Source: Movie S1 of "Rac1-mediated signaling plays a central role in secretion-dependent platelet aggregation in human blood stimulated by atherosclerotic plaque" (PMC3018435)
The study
The authors use NSC23766, a small-molecule inhibitor of the GTP-binding protein Rac1, to test what Rac1 signalling does in human platelets kept in blood or plasma and exposed to several stimuli, including material from human atherosclerotic plaques.

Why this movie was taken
It is the flow experiment. Hirudin-anticoagulated human blood is perfused at 37°C over microfluidic channels coated with human plaque homogenate, at an arterial wall shear rate of 1500 per second, for about 10 min. Mepacrine added to the blood makes platelets visible as green fluorescence. Two parallel channels are filmed at the same time: upper, control blood; lower, blood pre-treated with 300 µM NSC23766 for 5 min. Flow runs from right to left (arrow). The printed clock runs from 0:00:15 to 0:10:24 (h:min:s). Scale bar 50 µm.

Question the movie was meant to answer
What do platelets do over time on a plaque-coated surface under arterial flow, where in the channel does it happen, and does blood pre-treated with NSC23766 behave the same as control blood or differently?

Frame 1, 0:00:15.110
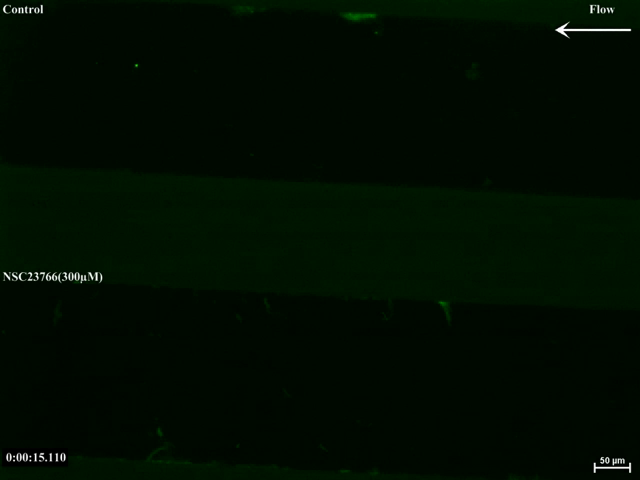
Human platelets are being carried at arterial shear over plaque homogenate, a surface rich in matrix that is normally hidden inside the vessel wall. From other work, plaque collagen binds plasma von Willebrand factor, which briefly catches fast-moving platelets through GPIb. Collagen then triggers GPVI signalling, and activated integrins hold the platelets firmly. Dense granules release ADP, and thromboxane is made, recruiting more platelets into aggregates. Hirudin blocks thrombin, so growth here should depend mainly on these platelet pathways rather than on fibrin formation. Mepacrine accumulates in platelet dense granules, so local brightening will mainly report platelet accumulation, although leukocytes can also take it up.

Rac1 acts downstream of GPVI, supporting PLCγ2 signalling, secretion and actin-driven lamellipodia. NSC23766 blocks its activation by certain exchange factors, so the paired channels ask whether thrombus building needs that step; at 300 µM, off-target effects remain possible.

At 15 s neither surface carries a built-up thrombus, but the plaque coating is already uneven. A compact strip about 50 µm long on the control outer wall and a wedge-shaped fibre about 30 µm long on the treated inner wall are the brightest deposits; fainter patches and curved wisps lie mostly near the side walls. They are probably autofluorescent plaque material, perhaps with the first platelets attached. One bright point in the control channel may be a single adherent platelet. Treatment cannot yet be judged.

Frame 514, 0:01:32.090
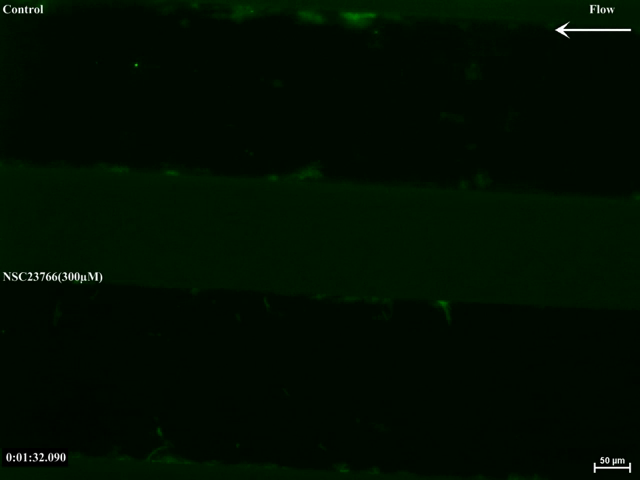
Platelets in the control blood have begun to hold on and recruit others, mainly along both side walls. Mepacrine-labelled foci appear there from about 30-50 s, then brighten in place until 1:32, so capture has become stable adhesion and early aggregate growth. On the outer wall, the largest focus builds on the lumen side of the strip already bright at 15 s. Only faint patches form across the channel floor. Thicker or more collagen-rich plaque at the edges could explain this pattern. Slower flow in the corners might also help, by giving bonds, ADP and thromboxane time to act, but low shear alone is a weak explanation: on evenly coated collagen, platelet accumulation rises with wall shear rate from 300 to 1700 per second (PMC7037340).

In the NSC23766-treated blood, small deposits also emerge along the side walls, clearest after about 1 min, but they are thinner and dimmer. Platelets can therefore still attach when Rac1 is inhibited, while build-up seems slower, though it is too early to separate this from uneven coating.

The curved wisps barely change, which supports plaque fibres rather than growing thrombi. The control's bright point has neither moved nor grown, so it may be a particle rather than a recruiting platelet.

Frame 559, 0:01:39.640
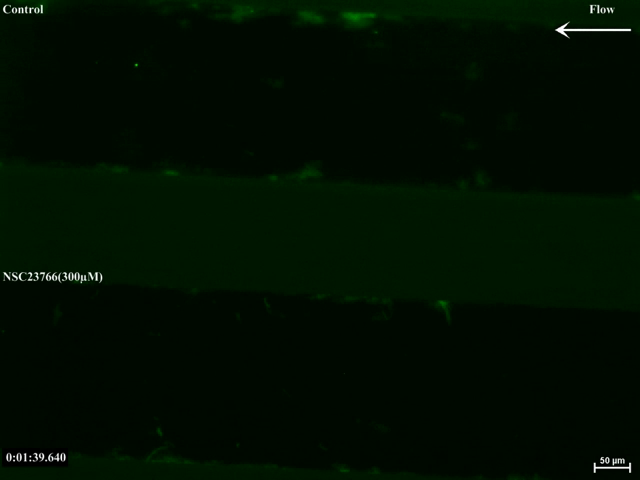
The platelets already attached in both channels hold their ground over these 7.5 s, while the largest control deposit keeps growing slowly. The control foci along the side walls keep their positions and outlines, with no piece breaking off or sliding downstream, so these platelets are firmly anchored, probably by activated integrins (α2β1 on collagen, αIIbβ3 on von Willebrand factor and fibrinogen) rather than by short-lived GPIb bonds alone. On the outer wall, the lumen side of the main mass gains roughly a tenth in mepacrine signal, a continuation of its earlier steady growth; the other foci show no clear gain. At 1500 per second, a platelet 1 µm off the wall moves at roughly 1.5 mm/s and would cross this field in under a second. Many platelets have therefore passed close to the surface and only a few have stayed, mostly where an aggregate already exists.

The thinner deposits in the NSC23766-treated blood are just as stable, so Rac1 inhibition does not visibly loosen what has already attached. This interval is too short to compare growth rates.

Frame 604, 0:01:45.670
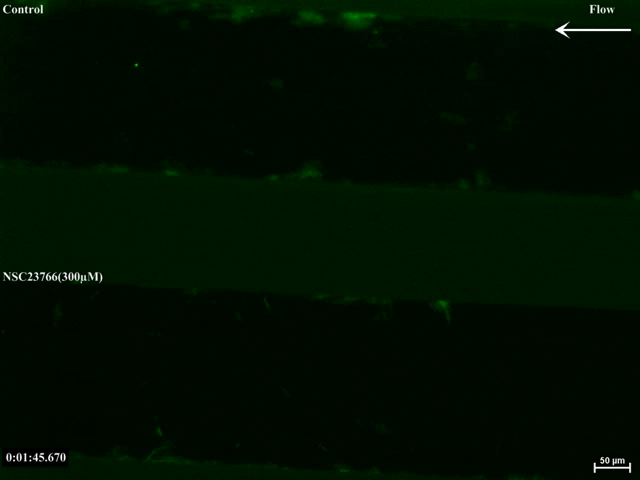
Control platelets keep joining the largest outer-wall mass, while the other deposits show no clear net change over these 6 s. The lumen side of that mass gains about 5% in mepacrine signal against a steady neighbouring wall, and part of its edge lies over surface that was bare at the start. A brief brightening of the side walls and deposits in both channels, gone again by the end of the interval, masks any smaller gains elsewhere. The fainter patches on the channel floor keep their places and so also resist arterial drag, whether they are thin platelet layers or plaque material with few platelets attached. The treated deposits are equally steady, so this interval adds little to the comparison.

Steady mepacrine signal at the other sites does not mean that their platelets are inactive. GPVI signalling, integrin activation and shape change would be invisible here, and dense-granule secretion could even release some dye and offset the arrival of a few new platelets. The simplest reading is still that net recruitment at most sites is too slow to detect in a few seconds.

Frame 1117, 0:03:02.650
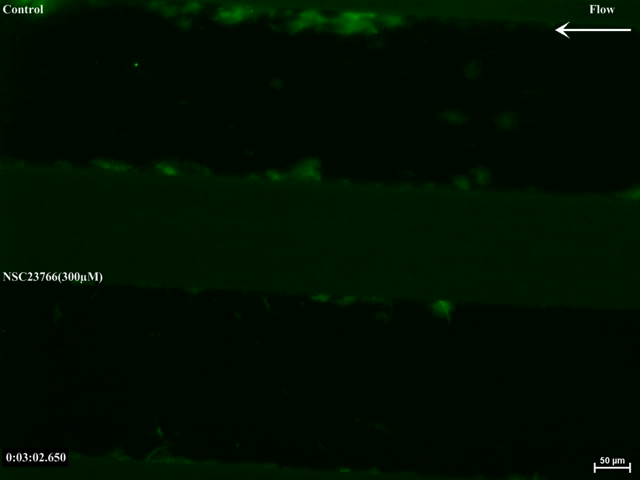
Control platelets are now adding to anchored aggregates faster than they are lost. Over these 77 s, the mepacrine-labelled foci on both side walls brighten gradually and thicken into the lumen. On the wall with the largest deposits, neighbouring foci nearly merge. Growth stays centred on the earlier sites, as expected if adherent platelets capture passing ones through αIIbβ3 bridges of von Willebrand factor and fibrinogen, reinforced by local ADP and thromboxane. The floor patches become rounder and slightly brighter, which favours small platelet aggregates over bare plaque, but they remain far behind the edges.

NSC23766-treated platelets also accumulate, but mainly at one wall focus, where a rounded deposit surrounds a still-visible fibre, and in small clumps just downstream. Most other fibres stay unchanged. Adhesion and limited aggregation thus persist, while the growing gap from control fits weakened GPVI–Rac1–PLCγ2 signalling and secretion, although uneven coating or off-target inhibition could contribute.

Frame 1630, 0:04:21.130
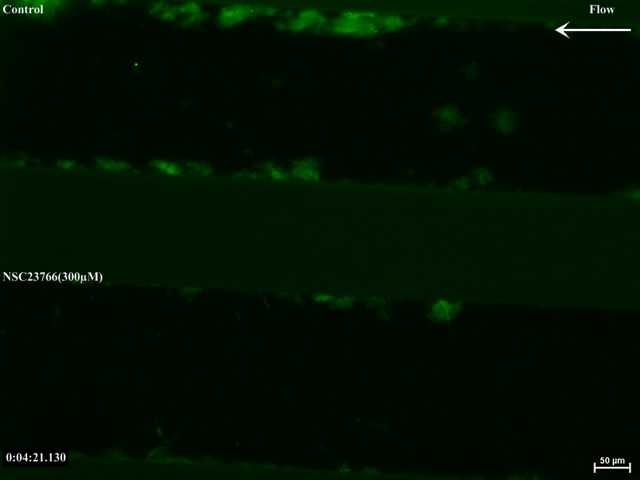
Control platelets keep building thrombi along both side walls, gradually rather than in bursts. The mepacrine-labelled masses brighten and fill in, most clearly in the downstream clusters, and a patch that was barely visible on the inner wall becomes a distinct focus. ADP and thromboxane swept downstream may help recruit platelets there, though a small deposit also appears upstream of the largest mass. Two floor patches grow into rounded aggregates, so the floor can support thrombi too; others stay faint, which suggests that local plaque composition matters as well as shear.

In NSC23766-treated blood, the fibre-centred deposit widens from roughly 30 to 45 µm, rivalling single control aggregates, but nearly all of this happens before about 4:00, after which it stalls. Its downstream neighbours enlarge slightly, and one further thin deposit emerges beyond them on the same wall. Most other sites barely change. Rac1 inhibition therefore does not stop growth once an aggregate is established, although that growth is not sustained. The deficit now looks more like fewer productive sites than uniformly slow growth, perhaps because weakened GPVI signalling suffices only on collagen-rich material, although uneven coating remains possible.

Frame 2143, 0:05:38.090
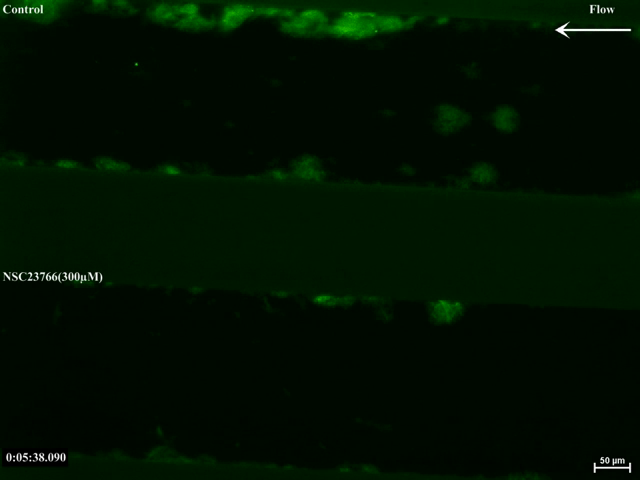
Control platelets are still building thrombi, but growth is no longer uniform: some aggregates gain platelets while others shrink. On the outer wall, the mepacrine-labelled masses fill in and nearly join. The two floor aggregates become denser, the larger reaching about 50 µm, and a rounded aggregate consolidates upstream on the inner wall. Further downstream on that wall, two deposits dim and thin over tens of seconds, mostly after about 4:45, each leaving a smaller core. Neighbours brighten meanwhile, so general bleaching is unlikely. Loosely bound outer platelets are probably being shed under drag, though dye release during secretion or contraction could contribute. Stable anchoring therefore does not apply to every control platelet, as my earlier notes implied.

In NSC23766-treated blood, the fibre-centred aggregate becomes denser, increasingly masking its fibre, and a rounded deposit now forms around fibres on the opposite wall. Some apparently inactive sites were thus slow to start, so delayed initiation may explain part of the deficit. Total build-up remains well below control.

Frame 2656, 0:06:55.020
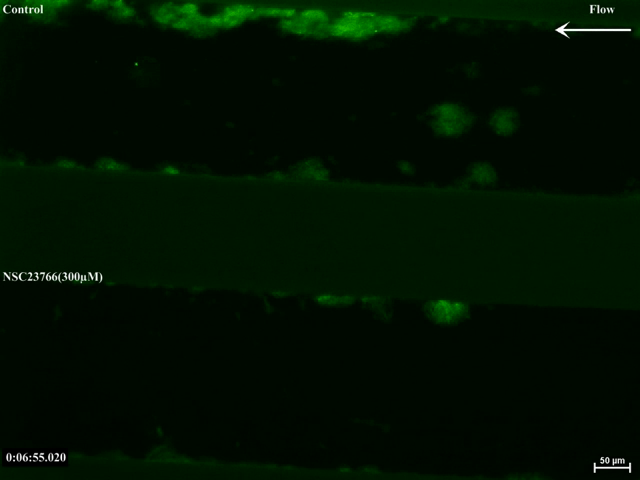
Platelet recruitment is now concentrating at a few established control aggregates, while other deposits stall or thin. In control blood, the larger floor aggregate widens from about 50 to 60 µm, whereas the one just upstream shows no lasting growth. Released ADP and thromboxane drifting from that neighbour may help. The outer-wall masses close most of their remaining gap with a thin bridge along the wall, and a faint patch near the inner wall becomes a compact focus, so new growth is still starting. Several inner-wall aggregates, including the largest, dim to a low point near 6:40, probably through platelet loss or compaction, although dye release could contribute.

In NSC23766-treated blood, build-up reaches its maximum and starts to reverse. The opposite-wall deposit and the strip beside the main aggregate peak near 6:00, their neighbours near 6:20 after one spreads slightly, and the fibre-centred aggregate, which had widened by about 10 µm to match the control floor aggregate, near 6:37; each then dims. Platelet–platelet recruitment can therefore continue for minutes despite treatment, but not as long as in control blood. These early peaks weaken my suggestion that delayed initiation would narrow the deficit. Productive sites remain scarce.

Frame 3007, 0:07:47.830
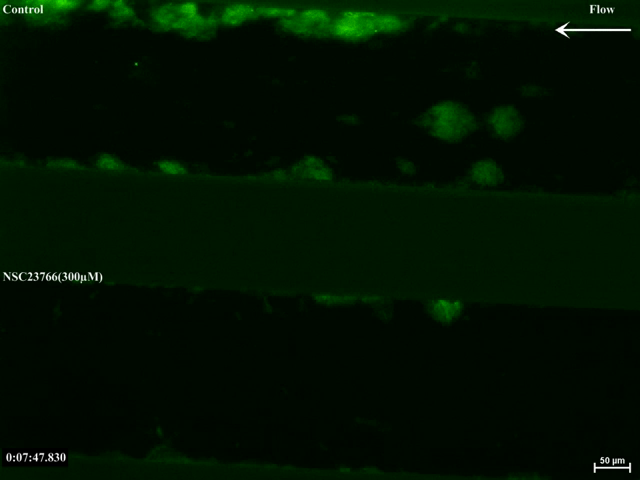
The two channels now move in opposite directions: most control thrombi gain platelets, while all the larger NSC23766-treated deposits lose signal. In control blood, the large floor aggregate widens from about 60 to 75 µm and draws out a downstream tip, as expected if arriving platelets bind in its slower-flowing lee. Its upstream neighbour, which had stalled, enlarges too, and a faint new patch forms downstream. Along the inner wall, at least five aggregates that had thinned or paused, including the largest, regrow together from about 7:00, so earlier shedding did not exhaust their capacity to recruit. Such timing hints at a channel-wide cause, perhaps shared mediators or a change in platelet delivery. The outer-wall mass, however, opens a gap after about 7:15, so control thrombi also lose or compact material.

In treated blood, the fibre-centred aggregate shrinks from about 60 to 48 µm, fastest between 7:00 and 7:20, and its fibre shows again; the adjacent deposits thin. Outer platelets are probably detaching, perhaps because weaker secretion leaves αIIbβ3 bonds poorly sustained, although contraction or dye release could contribute. My earlier view that treatment mainly limits productive sites is therefore incomplete: retention may also be impaired.

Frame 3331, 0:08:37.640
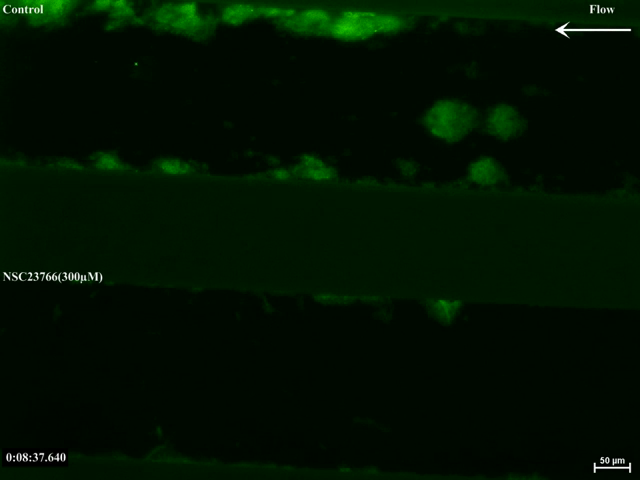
Control platelets keep building thrombi on the floor and inner wall, while NSC23766-treated platelets continue to leave theirs. In control blood, the large floor aggregate gains nearly a third in mepacrine signal, mostly by filling in and broadening across the flow; its downstream tip recedes, so binding in the lee was only partly lasting. Its upstream neighbour grows until the two almost touch. The largest inner-wall aggregate and its upstream companion brighten further, beside a small focus that also gains. Growth is not universal: the outer-wall masses stop gaining, and the new floor patch largely disappears between about 7:55 and 8:04, fast enough to suggest detachment.

In treated blood, the fibre-centred aggregate dims gradually and narrows from a rounded mass to a wedge around its branching fibre, and the adjacent wall strip and opposite-wall deposit thin too. The platelets that remain are probably held directly by collagen, whereas outer ones depend on αIIbβ3 bridges that weakened secretion may not sustain. Comparable retreat is known from other work: inhibiting Syk, a kinase in the GPVI pathway, makes preformed aggregates on plaque shed platelets down to a monolayer (PMC8745592). Dye release or contraction could add to the dimming, but losses at several sites strengthen my suggestion of impaired retention.

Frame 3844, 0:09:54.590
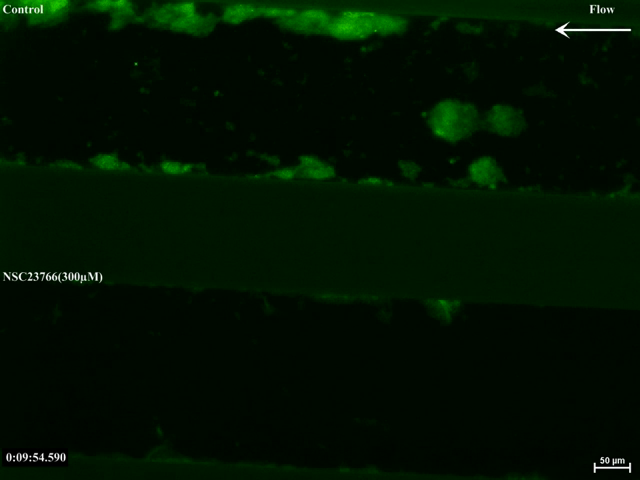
Control platelets now spread over the previously sparse floor while total thrombus mass stops rising. From about 9:10, many faint mepacrine-labelled specks emerge between the aggregates, roughly tripling the countable spots by 9:54, and most stay in place; they are probably single platelets or tiny clusters. A few brighter, compact points attach too, beside the upstream inner-wall aggregate by 9:15, on open floor by 9:25 and at the large floor aggregate's downstream edge by 9:54; these could be platelet clumps or leukocytes captured through platelet P-selectin. Some inner-wall aggregates still gain, the large floor aggregate levels off after about 9:15, and the outer-wall masses dim slightly. Edges along the inner wall become crisper, consistent with actomyosin contraction or with clearer overlying blood, which could also reveal existing specks. A refocus of the whole field is less likely, because neither the control's fixed bright point nor the treated fibres sharpen. Slower flow could favour new attachment.

NSC23766-treated platelets show no comparable floor spread. Their fibre-centred wedge and adjacent wall strip dim further, but slowly, leaving a fibre-bound remnant. This supports impaired retention as well as scarce initiation, though dye loss remains possible.

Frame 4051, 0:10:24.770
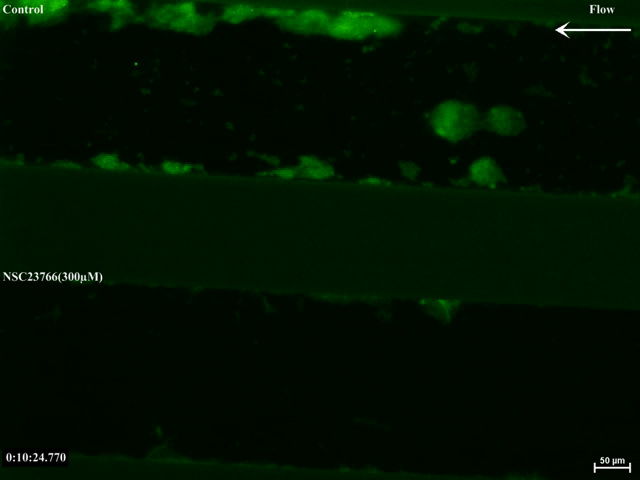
Control thrombi are past their plateau: over these 30 s, losses slightly exceed gains, and total mepacrine signal falls by about 5% while the wall and floor aggregates keep their positions and most of their mass. The upstream end of the large outer-wall mass draws back slightly, by compaction or minor platelet loss. Most of the faint specks persist on the floor, so they are firmly attached. Two of the compact points that had just appeared dim in place, most strongly at the large floor aggregate's downstream edge, while the one beside the upstream inner-wall aggregate stays bright. Dense-granule release of mepacrine after activation could explain such selective dimming; defocus fits less well.

In NSC23766-treated blood, the fibre-bound remnant stays. A small deposit shows at its downstream shoulder near 10:13, is gone by 10:17 and shows again from about 10:22, as if platelets or a loose clump attach only briefly. Losses have therefore slowed and capture has not ceased, but no large aggregate re-forms.

Over ten minutes, Rac1-inhibited platelets still adhered and aggregated locally, but they formed fewer thrombi and kept less of their main one. This fits weakened GPVI-driven activation and secretion; one channel pair cannot exclude uneven coating or off-target effects.

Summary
Plaque matrix captures platelets from fast-flowing blood. From other work, von Willebrand factor slows them through GPIb, collagen activates them through GPVI, and integrins, ADP and thromboxane build aggregates; hirudin blocks thrombin's contribution.

At 0:15 neither channel held a built-up thrombus, but bright plaque material already marked the control outer wall and the treated inner wall, and the largest deposit in each channel grew there. Control platelets formed anchored foci along both side walls by 1:32, and these grew gradually; two floor patches became rounded aggregates. Inner-wall deposits thinned after about 4:30, then regrew together from about 7:00. The larger floor aggregate reached about 75 µm by 7:47 and kept filling in until about 9:15. Small specks spread over the floor after about 9:10. Total mass levelled off after about 9:00 and fell slightly by 10:24.

NSC23766-treated platelets also adhered, but substantial build-up was confined to a few wall sites. Their deposits peaked between about 5:50 and 6:40. The main aggregate, centred on a probable plaque fibre, reached about 60 µm and then shrank to a fibre-bound remnant. Total signal was roughly a tenth of control until about 7:00, then fell to a few per cent. Rac1 inhibition thus probably weakens both thrombus initiation and retention.

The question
Control platelets adhere, aggregate and then remodel over ten minutes, first and most heavily along the side walls, later at isolated floor sites. NSC23766-treated blood behaves differently: its platelets form fewer, mostly wall-associated deposits, almost none on the floor, and the main aggregate does not last. Treatment reduces thrombus formation without abolishing adhesion or aggregation.

The movie shows time course, location and the difference clearly for this channel pair; 1:45, 5:38, 7:47 and 10:24 show it best. It answers only partly whether Rac1 is the cause, because there is no replicate, the coating looks uneven from 0:15, 300 µM may act off target, and mepacrine release could lower signal without platelet loss. A different Rac inhibitor, EHT1864, also reduces spreading and aggregation of human platelets in response to GPVI agonists (PMC8998833), which makes a Rac contribution plausible.

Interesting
The treated main aggregate reached the width of a control floor aggregate, then from about 6:40 retreated to its fibre just as control aggregates regrew. Rac1 may help sustain platelet–platelet bonds; I am moderately confident of loss, less of mechanism. On plaque, inhibiting the GPVI-pathway kinase Syk also makes formed aggregates shed platelets (PMC8745592). Membrane-labelled platelets, whose signal does not depend on granules, would separate detachment from dye release; adding ADP could test for rescue.

Control floor specks appeared only after about 9 min and only in that channel. They could be platelets primed by mediators from thrombi, or existing platelets revealed by a change in overlying blood or flow; fixed features did not sharpen, so a refocus of the whole field is unlikely. I am unsure. Confocal imaging with measured flow and P2Y12 blockade would discriminate.

Two control floor aggregates lying in line with flow began alike, yet the downstream one became larger, and their gap nearly closed by 8:37. Upstream mediators or disturbed flow may favour downstream recruitment; confidence is low with one pair. Micropatterned collagen spots at set spacings, with or without apyrase and aspirin, could test this.

